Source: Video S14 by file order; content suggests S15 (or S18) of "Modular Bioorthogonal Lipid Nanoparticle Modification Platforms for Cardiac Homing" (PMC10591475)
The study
The authors build a two-part protein coat for lipid nanoparticles (LNPs): a GFP membrane anchor coupled to an mCherry module, with or without the fibronectin-binding bacterial protein CshA. They test coated LNPs on cultured cells and in live zebrafish larvae.

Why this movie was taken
It is probably one of the protein-only controls. Protein (2 nL, 30 µM) was injected into the duct of Cuvier of a larva 2 days after fertilization and filmed by confocal microscopy in the heart, dorsal aorta or caudal vein plexus. Red is mCherry; GFP would be green. Single panel, printed clock 0 to 30.30 s, scale bar 10 µm. Unsure: file order points to the heart with protein 2 (CshA-mCherry-SpyTag), but the 10 µm bar and the view suggest a peripheral vessel, most likely the dorsal aorta. Protein 3 (mCherry-SpyTag, no CshA) is also possible.

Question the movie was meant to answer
Where is the mCherry signal in the imaged region after injection, and does its distribution change during filming?

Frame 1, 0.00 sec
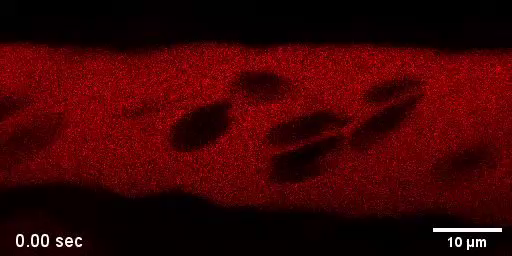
The system is the bloodstream of a zebrafish larva two days after fertilization, where a beating heart drives plasma and nucleated blood cells through a tube of thin endothelium. This vessel is about 19–24 µm wide, which fits a trunk vessel such as the dorsal aorta, although the site is uncertain. The injected mCherry protein acts as a plasma tracer, and the experiment asks whether it stays in circulation, collects on the wall or leaks into tissue. If the protein carries CshA, it could bind fibronectin, which is found both in plasma and in the matrix beneath the endothelium; without CshA, little specific retention is expected.

At this moment the protein is dissolved in the plasma and fills the lumen. Its signal is about a quarter weaker toward the lower wall, probably because the optical section slopes out of the round vessel there. The blood cells, most likely erythrocytes, exclude it and appear as unlabelled ovals roughly 8–10 µm long, with plasma filling even the narrow gaps between them. Their shared slant may partly come from moving during the line-by-line scan, so it is a poor guide to true shape. The mCherry signal stops at the vessel margin, with no brighter rim along the wall and almost none in the surrounding tissue, so the endothelium is holding the protein in and no wall accumulation is evident yet.

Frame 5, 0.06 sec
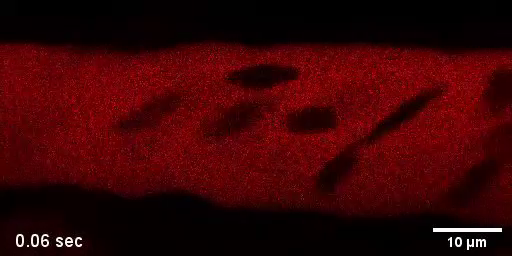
Blood flow has rearranged the cells across the whole lumen within 0.06 s, far too fast for crawling or diffusion, so the heart's pumping must be driving it. The cell silhouettes cannot be reliably matched between the two moments. In the dorsal aorta of 48-hour zebrafish, line-scan velocimetry found peak blood speeds of about 1.5–2.5 mm/s, the lower value under heavy anaesthetic (PMC1955438). Such a speed would carry every cell out of this 74 µm field between two views, so total replacement is plausible here, but direction cannot be read. One cell near the upper wall sits close to an earlier silhouette; at such speeds it is probably a newcomer.

The cells now range from short and broad to thin streaks slanting more steeply across the scan than before. Flattened, oval erythrocytes that tumble would appear face-on or edge-on, and a fast phase of the heartbeat would add strong scan distortion. Plasma closes around them immediately, so mCherry still fills the lumen. The signal looks slightly dimmer, too small a change to call clearance. The wall stays still, with no bound rim or leak.

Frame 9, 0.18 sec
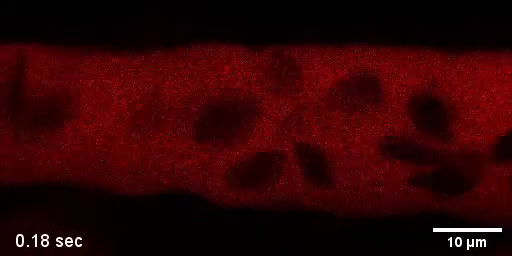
Flow keeps delivering new cells. Over 0.12 s the blood in this segment is replaced again, and more cells now crowd the section, about ten against seven or eight, so cells arrive unevenly spaced rather than as a steady file. The cell near the upper wall has left its position, which weakens the idea of a slow marginal cell; nothing here is adhering to endothelium.

The shared slant has broken up: several cells are now broad ovals, and neighbours tilt in opposite directions. Erythrocytes tumbling in shear would do this, and slower flow between heartbeats would also reduce scan distortion. At the 2–3 beats per second typical of this age, 0.12 s is a sizeable part of a cycle, so the loss of slant since 0.06 s probably marks the passage from a fast to a slower phase. The faint silhouettes are probably cells partly outside the optical section, with plasma above or below them, rather than cells taking up protein.

Plasma mCherry has dimmed stepwise and is now about a fifth weaker than at the start. No vessel could clear or leak that much protein in 0.18 s, so part is probably light-induced dimming as scanning begins, more marked when slowing plasma stays longer under the laser. The signal still ends at the unmoved wall, without a bound rim or leakage.

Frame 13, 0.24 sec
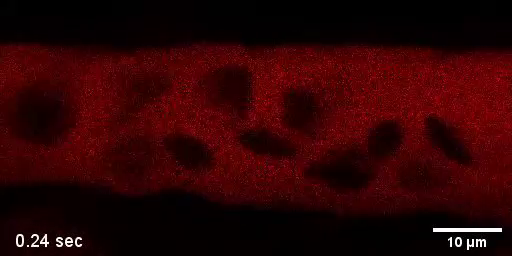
Blood is flowing toward the narrower end of this segment, and the cells can now be followed. About nine erythrocytes probably keep their arrangement as a group while shifting 16–20 µm in 0.06 s, roughly 300 µm/s; two others enter behind them. The large cell near mid-vessel, if matched correctly, went about 27 µm (450 µm/s), faster than cells nearer the wall. That fits drag at a stationary endothelium, which slows the outer layers and creates the shear that turns cells over. The cells now lack the steep common slant they had at 0.06 s, so the heart is probably between its strong pushes and this is a slow phase; blood that could not be matched earlier was moving faster. Without body orientation, the direction does not distinguish artery from vein.

Some cells change outline as they travel, consistent with tumbling, and one near the lower wall fades, supporting movement partly out of the optical section. The mCherry protein remains dissolved in plasma, with no wall-bound rim or leak and no clear change in level.

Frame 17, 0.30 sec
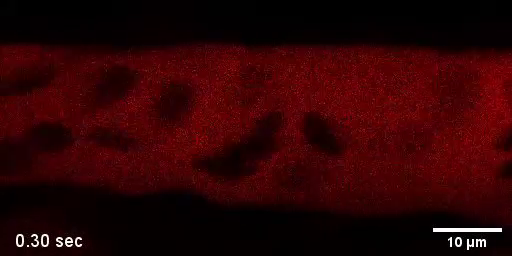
Flow carries the same group of erythrocytes onward toward the narrower end at nearly the same speed. About ten cells can be matched, each moving roughly 16–23 µm in 0.06 s (about 275–380 µm/s), while the large leading cell leaves. With little change in speed over two intervals, the heartbeat is probably in a slowly changing phase. Cells near the upper wall travel almost as far as most mid-vessel cells, so my earlier centre-to-wall speed difference now rests weakly on one match. Cells sharing a crowded lumen often move with such a blunted profile.

Within the group, two neighbouring cells now meet or overlap after one changes tilt, probably by tumbling; this need not mean adhesion. Other silhouettes darken or fade as cells shift through the optical section. A cell-poor stretch of plasma follows, with two cells just entering behind it, confirming uneven spacing.

The mCherry protein fills that gap as dissolved tracer, without a bound rim or leak.

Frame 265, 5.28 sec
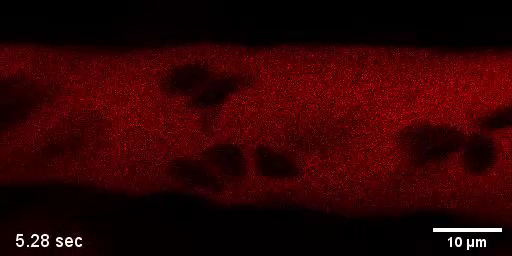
The circulation is holding a steady state: over about 5 s, some 16 heartbeats at the roughly three per second now measurable, blood has kept streaming through this segment while the vessel and tracer distribution look the same. Cells still travel toward the narrower end. Matched erythrocytes cover about 16–20 µm in 0.06 s (roughly 300 µm/s), and those reaching the present view have probably gone 28–31 µm in the latest step, as a new heartbeat starts to push. Between such slow phases the cells slant steeply and outrun the frames, so average speed is well above 300 µm/s, probably near 1 mm/s, and several millimetres of blood have passed. The cells seen here are new arrivals. They come in small clusters separated by cell-poor plasma, and none has stayed attached to the endothelium. A compact bright particle near the lower wall at 3.06 s was gone within 0.12 s.

The mCherry level rises in each fast phase and falls by about a fifth as blood slows, so the heartbeat sets the flicker and the early dimming was not clearance. Slow plasma probably dims under the laser until fresh plasma replaces it. The protein shows no bright rim or spread into tissue. A thin bound layer could be hidden beside bright plasma, so this cannot tell whether CshA is present.

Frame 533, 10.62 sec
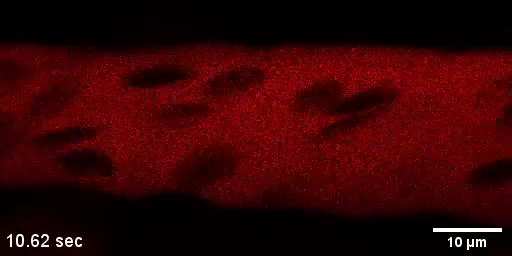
The heart's pulse can now be read in the flow, which favours an artery, probably the dorsal aorta. Just before this moment the erythrocytes were in a slow phase, with matched neighbours moving about 14–20 µm in 0.06 s (roughly 230–330 µm/s) toward the narrower end. Blood then accelerates as a new beat drives it through: by 10.62 s the cells can no longer be followed, and apparent matches may pair different cells. The slanted, drawn-out silhouettes return, as fast motion during the scan would produce. Their tilt, calibrated against cells that can be followed, suggests peak speeds above 1 mm/s, probably 1.5–3 mm/s. That agrees with the 1.5–2.5 mm/s measured by line scans in the aorta at this age (PMC1955438). The unmatched cells between 0.00 and 0.06 s also belong to a fast phase.

Plasma mCherry brightens by about a fifth with this surge, recovering first at the upstream end, as fresh plasma replaces plasma that dwelt under the laser. Over the longer 5 s interval the wall keeps its contour and no cell has stuck. The beat-averaged level is only a few percent lower than at the start, without rim or leak. The endothelium still retains the protein in circulating plasma.

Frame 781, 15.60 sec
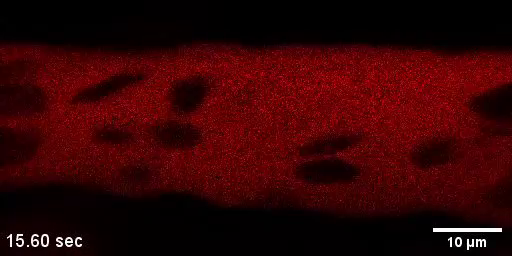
The heartbeat's effect on flow is clearer now because a deceleration can be followed. Between about 15.36 and 15.42 s, seven matched erythrocytes move roughly 19–26 µm (about 320–430 µm/s) toward the narrower end. In the next 0.06 s, part of that group covers only 9–14 µm (about 150–230 µm/s), without stopping or reversing. Matches then become unreliable and the cells slant again, as a new beat accelerating the blood would predict. This supports an artery, though some veins also pulse. It also shows that 300 µm/s is a speed on the way down, not the floor between beats.

Over the longer interval the system is steady. Erythrocytes still arrive in clusters separated by cell-poor plasma, and none stays on the wall. One compact bright particle, possibly aggregated mCherry protein or labelled debris, appeared in the lumen at 15.54 s and is no longer visible, so it was not retained here; similar particles crossed earlier, at 3.06 and 6.12 s. The endothelium still confines the dissolved protein, with no rim or leak. Averaged over beats, its signal is about 4–5% lower than in the first seconds, a slow drift that bleaching alone could explain.

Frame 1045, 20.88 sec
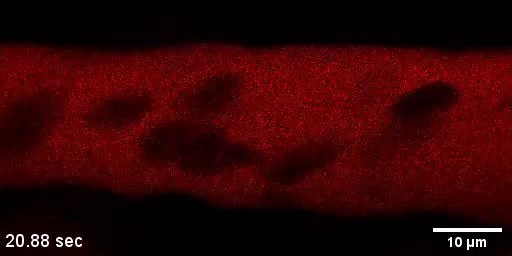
Blood flow remains in the same pulsing steady state, and the heart keeps replacing the cells while the mCherry protein stays in the plasma. Erythrocytes still move toward the narrower end. Between 20.64 and 20.76 s, two neighbouring cells and then three others each move about 19–22 µm per 0.06 s (roughly 320–370 µm/s), a slow part of the beat. After 20.76 s the next beat takes over: cells tilt along the scan and cannot be matched reliably, while plasma mCherry brightens by about a fifth between 20.76 and 20.88 s. A tight group at 20.82 s and a similar one now, 20–25 µm further on, are therefore probably different cells, since blood in this phase should cross most of the field in one step. This again links flow and tracer brightness to the heartbeat, as expected in an artery.

Cell number still swings between neighbouring moments, from ten or more to about seven, as clusters pass. The blurred silhouettes are probably cells partly outside the optical section.

After about 21 s, the wall contour is unchanged and no cell has stuck. Plasma mCherry shows no visible rim or tissue signal. Its beat-averaged level has drifted down by roughly 5–6%, too little to separate bleaching from slow clearance.

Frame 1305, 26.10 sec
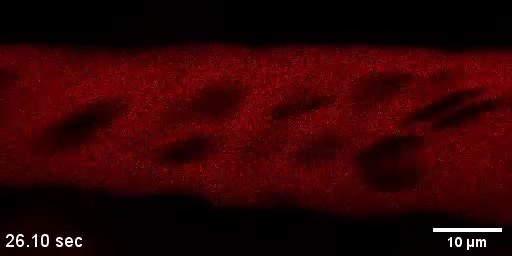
The heart drives blood through this segment in pulses, and a slow phase between two faster ones can now be followed. Erythrocytes are hard to match until about 25.86 s, which suggests fast flow. Between 25.92 and 25.98 s, seven or so matched cells move 17–23 µm toward the narrower end (about 280–380 µm/s). The next step carries four of them 25–29 µm (420–490 µm/s), and by 26.10 s the cells are drawn out and no longer traceable. Their steep slant suggests well over 1 mm/s. Fast phases recur every 0.33 s, about three beats per second, in step with the swings in slant and plasma brightness, strengthening the case for an artery. Erythrocytes look rounder or more upright in the slow phase and slanted as flow speeds up, so much of the shared slant is scan distortion.

Over the longer 5 s interval the system is otherwise unchanged. Two more compact bright particles crossed at 21.84 and 23.10 s, each visible only once, so neither was held here. The endothelium keeps its contour and holds no cells. The mCherry protein looks dimmer than at 20.88 s mostly because the views fall at different points of the beat. Beat for beat, its level is about 7–8% below the start, with no rim or leak.

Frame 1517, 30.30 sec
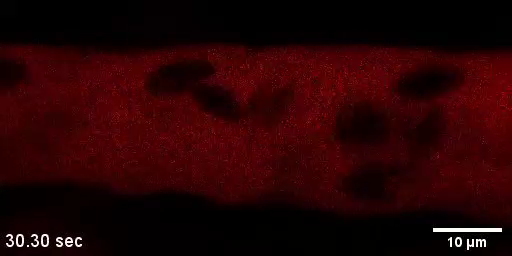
The heart is now between beats, and blood is coasting as slowly as in any phase followed so far. Between 30.18 and 30.24 s, four likely matched erythrocytes still moved 17–23 µm; in the final 0.06 s, eight move only about 7–12 µm (110–205 µm/s) toward the narrower end, without reversing. This repeated pulsing further favours an artery.

Wall drag is now clearer. Three cells near the upper wall and one near the lower wall advance 7–9 µm, while those farther in advance 10–12 µm. One inner cell closes on an upper-wall neighbour and another draws level with its neighbour, so shear brings cells together without adhesion. The same difference holds across the slow phases of the whole movie, about 9 µm per step near the upper wall against nearly 13 µm in mid-vessel, so the centre-to-wall speed difference is well supported.

Over the full 30 s, the endothelium keeps its contour and holds no cell. The mCherry protein stays dissolved in plasma, without visible rim or leak. Its level swings by about a fifth with each beat and, beat for beat, ends about 8–10% lower than it began; bleaching probably explains this, but slow clearance could add to it. The movie thus shows a circulating tracer, but cannot exclude faint wall binding, slower accumulation or retention elsewhere.

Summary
The larva's heart drives plasma and blood cells, most likely erythrocytes, through an endothelial tube about 19–24 µm wide, with injected mCherry protein as the plasma tracer. The tracer filled the lumen at 0.00 s and still did at 30.30 s, while cells excluded it and appeared as unlabelled ovals. Blood moved toward the narrower end in pulses three times a second (3.03 per second, one every 0.33 s). Within each beat, matched cells slowed through about 400–500 µm/s and 300 µm/s to roughly 200 µm/s, as after 15.42 s and at 30.24–30.30 s, and cells near the wall lagged behind inner cells. In the fast phase they outran the frames. Their slant during the scan suggests peaks of 1.5–3 mm/s, in line with 1.5–2.5 mm/s measured in the dorsal aorta at this age (PMC1955438). This strong pulsing favours an artery, likely the dorsal aorta. Cells arrived unevenly, in small clusters separated by cell-poor plasma, and none was seen to stay attached. The endothelium kept its contour and confined the protein throughout.

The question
The mCherry protein is dissolved in the plasma, and its distribution across the vessel does not visibly change over 30 s. It fills the lumen around moving cells, without a bright wall rim or spread into tissue. Its level does change. It swings by about a fifth with every heartbeat, and beat for beat it declines by about 8–10% over the movie. The other mCherry movies of this paper that were compared also begin with their brightest frame and decline, so bleaching is the likely cause, but slow clearance is not excluded. A few compact bright particles (for example at 6.12, 15.54 and 23.10 s) passed in 0.12 s or less, and none was retained. The movie answers the question clearly for free protein in this segment, and only partly for binding: a very thin bound layer could be hidden beside bright plasma, and 30 s is short. It cannot show whether the protein carries CshA, or whether the heart retains it.

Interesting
First, the tracer reports the heartbeat. It is dimmest at the end of each slow phase, especially downstream, and recovers first at the upstream end when blood surges, while vessel width stays constant to within about 0.3 µm. Plasma probably loses some fluorescence while it dwells under the laser and is then replaced. The rhythm is sure and the cause fairly sure. Lowering laser power should shrink the swing without changing the flow.

Second, erythrocytes avoid the outer plasma. Cell shadows occupy about 35% of the time in mid-vessel but 1–5% within 1 µm of either wall and only 12–18% at 3 µm. Part of this is expected because a cell's centre cannot reach the wall. The cell-poor layer probably lubricates flow and affects how the protein reaches endothelium. I am fairly sure of the layer in this plane; maps at several depths would test its shape.

Third, blood kept moving forward in the slow phase of more than 80 beats, although some backward motion has been reported in the aorta at two days (PMC1955438). Elastic recoil of upstream vessels may sustain flow, but that is a guess, and a reversal shorter than 0.06 s would be missed. Faster imaging with heart rate altered would test it.

